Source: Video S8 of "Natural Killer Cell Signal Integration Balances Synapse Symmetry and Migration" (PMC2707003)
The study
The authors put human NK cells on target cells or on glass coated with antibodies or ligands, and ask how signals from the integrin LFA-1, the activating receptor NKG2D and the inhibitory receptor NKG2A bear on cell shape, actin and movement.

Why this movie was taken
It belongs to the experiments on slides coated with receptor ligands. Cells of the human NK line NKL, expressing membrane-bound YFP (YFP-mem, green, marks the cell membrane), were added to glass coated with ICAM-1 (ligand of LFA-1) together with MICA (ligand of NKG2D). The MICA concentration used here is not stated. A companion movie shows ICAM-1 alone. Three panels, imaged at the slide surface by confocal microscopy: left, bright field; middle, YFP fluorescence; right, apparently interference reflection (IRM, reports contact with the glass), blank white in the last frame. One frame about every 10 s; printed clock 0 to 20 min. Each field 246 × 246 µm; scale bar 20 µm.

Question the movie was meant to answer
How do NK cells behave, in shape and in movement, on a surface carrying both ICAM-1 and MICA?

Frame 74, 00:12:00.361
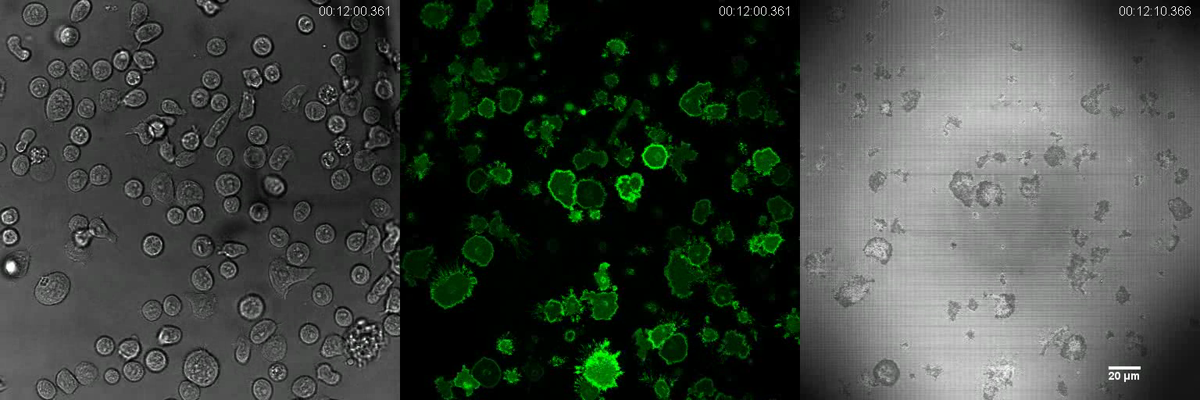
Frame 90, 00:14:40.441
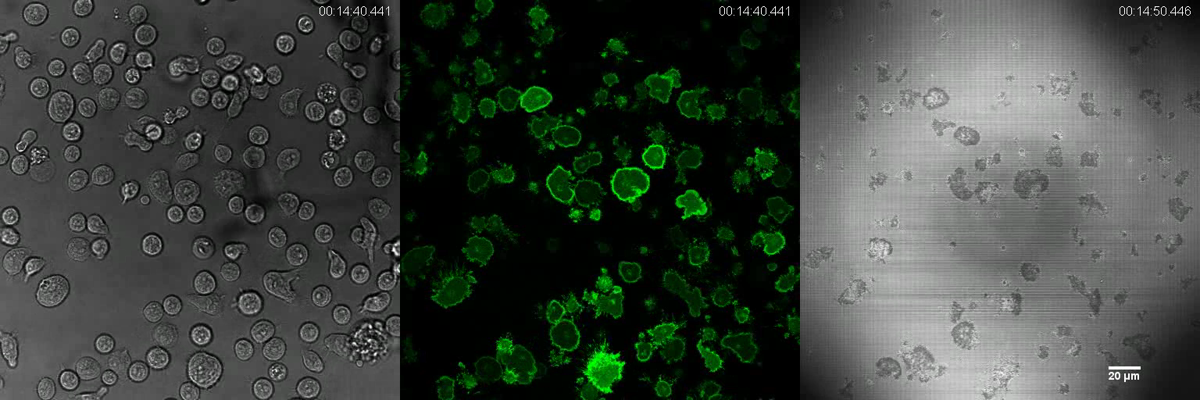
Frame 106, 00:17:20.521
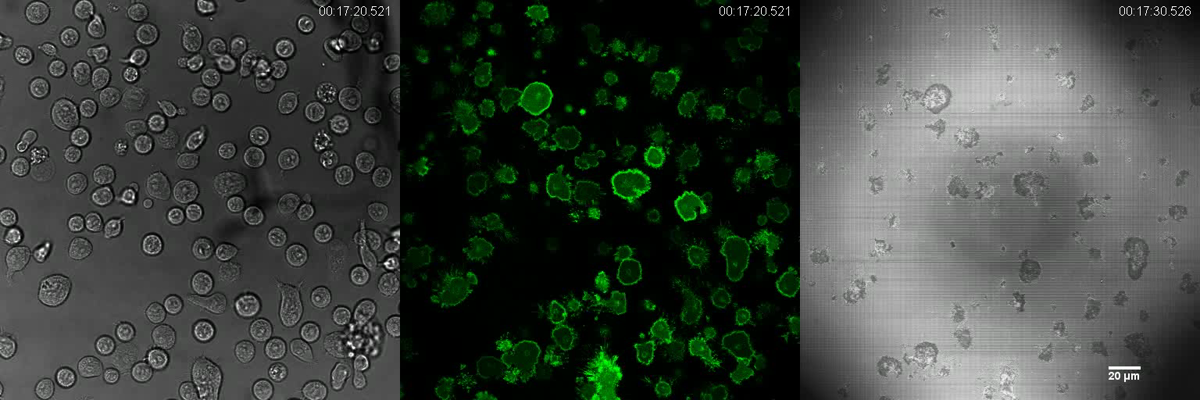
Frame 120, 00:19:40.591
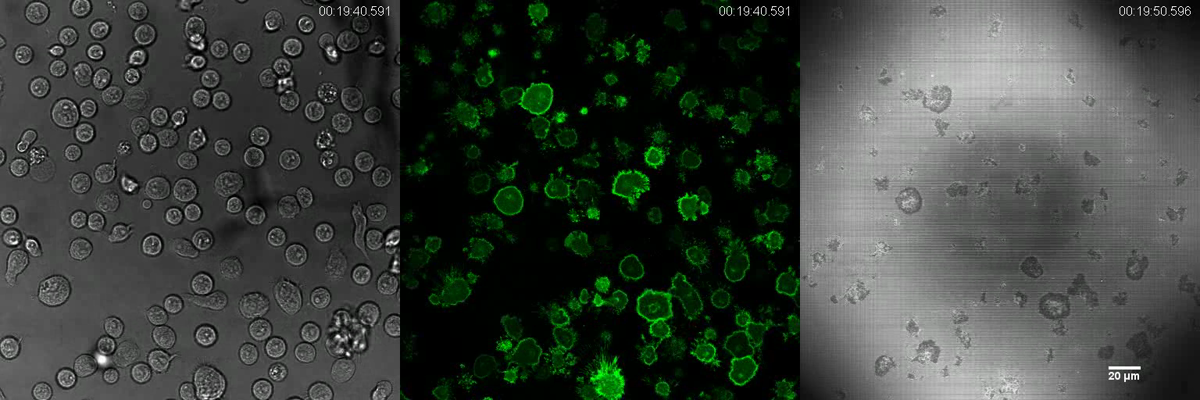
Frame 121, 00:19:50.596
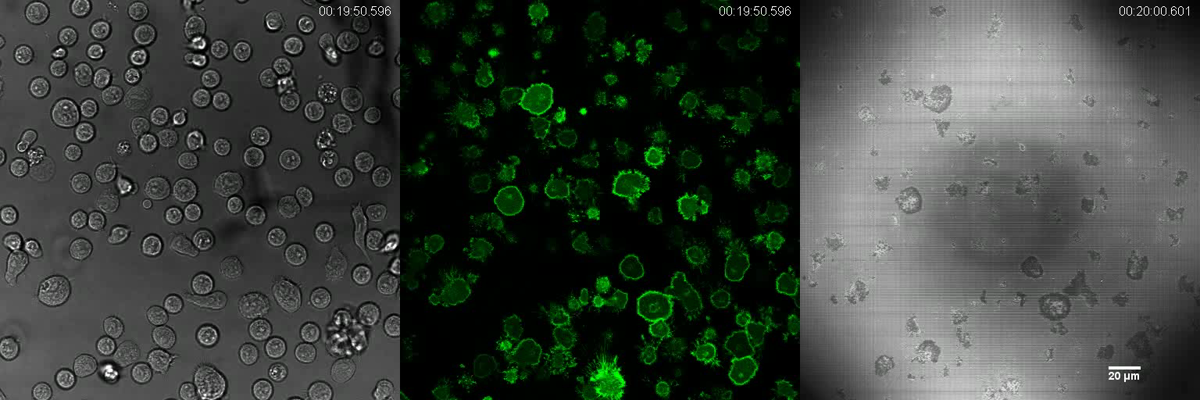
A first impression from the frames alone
A disc the notes call 'anchored' loses its dark interference contact minutes before its YFP-mem footprint shrinks. Seen: the interference patch under this disc is solid and dark at about 10:10-13:00. It turns mottled and paler at about 14:10-14:40 and is only faint fragments by about 15:20-16:00. YFP-mem still shows a bright, compact disc in the same place until about 17:20, and only then does it become smaller and spiky. The notes followed YFP-mem and kept describing this cell as fixed. The adjacent lobed cell keeps a dark contact at 14:10-15:50 in the same part of the field, which argues against a simple focus or illumination change. The one-frame lead of the interference panel is far too short to explain a lag of minutes. Inference: close adhesion is dismantled across the whole footprint while the membrane sheet stays spread, held perhaps by a few adhesions or by glycocalyx-scale attachment. Loosening of this kind would make stable area a poor readout of a stable synapse.

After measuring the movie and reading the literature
Immune cell loses close contact, outline shrinks less
A natural killer cell that had stopped on coated glass lost almost all of its close contact with the glass over about three minutes, while its fluorescent membrane outline, which was already slowly shrinking, kept a little over half of its area, so the outline overstated how much of the cell was still closely attached.

NK cells that meet MICA beside ICAM-1 stop and spread as discs. The first reader chose one disc and said its close contact, dark in interference reflection, vanishes minutes before its membrane footprint shrinks.

First, what goes against that. The footprint does not wait: YFP area falls smoothly from about 12:20, and on its own scale is half-changed at frame 92.0, against 92.5 or 89.7 for dark area. Only ring radius lags, by about one minute. Tests that would settle the mechanism, gap height and an adhesion reporter, cannot be run on this file, and the ICAM-1 movie offers only three long-lived cores.

What is seen in this one disc is a divergence in extent. Dark contact was a steady 0.58 of the YFP area until 13:20, 0.27 at 15:20 and 0.03-0.07 at the end, while YFP kept a little over half its area and its core did not dim. Darkness went from the rim inward, and the cell's bright-field contrast rose, as in rounding.

Is it the optics? 35 of 39 cores grew paler and the background became noisier, so some drift is possible. Yet small dark features deepened, a newer contact gained darkness, and the lobed neighbour stayed dark past 17:00. The last minutes deserve less weight.

Is it general in this movie? With automatically found cores and fixed windows, 13 of 16 early-dark cores lost over half their darkness; in the time-reversed comparison the figure is 3 of 7. Dark area reached half its maximum before YFP area in 15 of 16, though the two channels have different thresholds and neighbours touch. But only 3 of 16 kept 80% of their YFP area, and only one of those lost over half its dark area, so a sheet that stays spread is rare. Rim-first order is not a rule either: four outer first, five inner first, one tie.

The simplest account is contraction and rounding, with a thick confocal slice still recording membrane beyond interference range; this is inferred. Tethering by sparse adhesions is untested.

The paper shows contraction in Figures 1 and 2 and plots the MICA slides only as tracks and speeds (Figure 4). Figures 3, S1 and S2 do not bear on it. Its Methods say fluorescence and IRM edges correlated. The nearest paper, PMC6122987, finds NK contacts on MICA plus ICAM-1 steady for six minutes. What remains new is the late paired record: a new case of a known kind.

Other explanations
1) Focus, illumination or display drift. For: 35 of 39 cores became paler (median change 0.064); the global dark fraction of YFP fell from 0.38 to 0.20, background noise rose from 0.022 to 0.031, and background at the disc fell from 137 to 109 grey levels; the lobed neighbour fades by frame 121 (mean +0.03). In the time-reversed comparison 3 of 7 late-dark cores had been less than half as dark early, so not all change is one-way. Against: small dark features at (236,149), (170,252), (176,205) deepen to about -0.10, -0.10, -0.08; the lobed cell still has p10 -0.20 to -0.22 at frames 101-111 and a newer cell deepens to -0.09. About 0.1 as main cause; it may exaggerate the last minutes.
2) First reader's model: adhesion dismantled over a sheet that stays spread, held by a few adhesions or the glycocalyx. For: core YFP persists, a few dark fragments remain. Against: the sheet contracts throughout; 1 of 16 early-dark cores kept 80% of YFP area while losing more than half its dark area. No adhesion marker. About 0.12.
3) Bright reflections from ruffles or organelles cancelling dark contact. Some bright pixels occur. Not tested separately. About 0.06.
4) Death or lysis: no blebbing or YFP loss by frame 122. About 0.02.

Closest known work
Nearest: PMC6122987 (opened): primary NK cells on MICA plus ICAM-1 by IRM, contact maximal at about 1 min and of similar size to 6 min. Same ligands and method; differs in cells, no paired membrane area, ends before this event. PMC2707003 (opened): same cells, contraction measured by fluorescence. PMC10165398 (opened): HeLa, partial adhesion loss drives rounding with retraction fibres; same in kind, different cell and trigger. PMC5775504 (opened; search for IRM terms gave no relevant passage): T-cell synapse and kinapse modes. PMC4361759 (abstract only): nanometre membrane motions in T-cell contacts. Left as new: paired IRM and membrane-area record of late contact loss in NKL on ICAM-1 plus MICA.

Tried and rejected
YFP outline stable until 17:20: rejected. Uniform loosening in this disc: rejected by annulus half-times. Rim-first peeling as a general rule: tested and rejected, outer first 4, inner first 5, tie 1, of 10. Sheet staying spread as a general rule: 1 of 16. Pure focus drift: disfavoured by deepening dark features, not excluded for the last minutes. Earlier count of 12 of 15 picked the early minimum and could be biased; replaced by fixed windows, 13 of 16, with a time-reversed comparison of 3 of 7. Sigmoid fits of the innermost core failed (t50 CI 95-957). Hand-picked per-cell lags and component area ratios are superseded by a check. Not possible here: gap height, adhesion reporter, matched-section YFP, a well-populated ICAM-1 control.

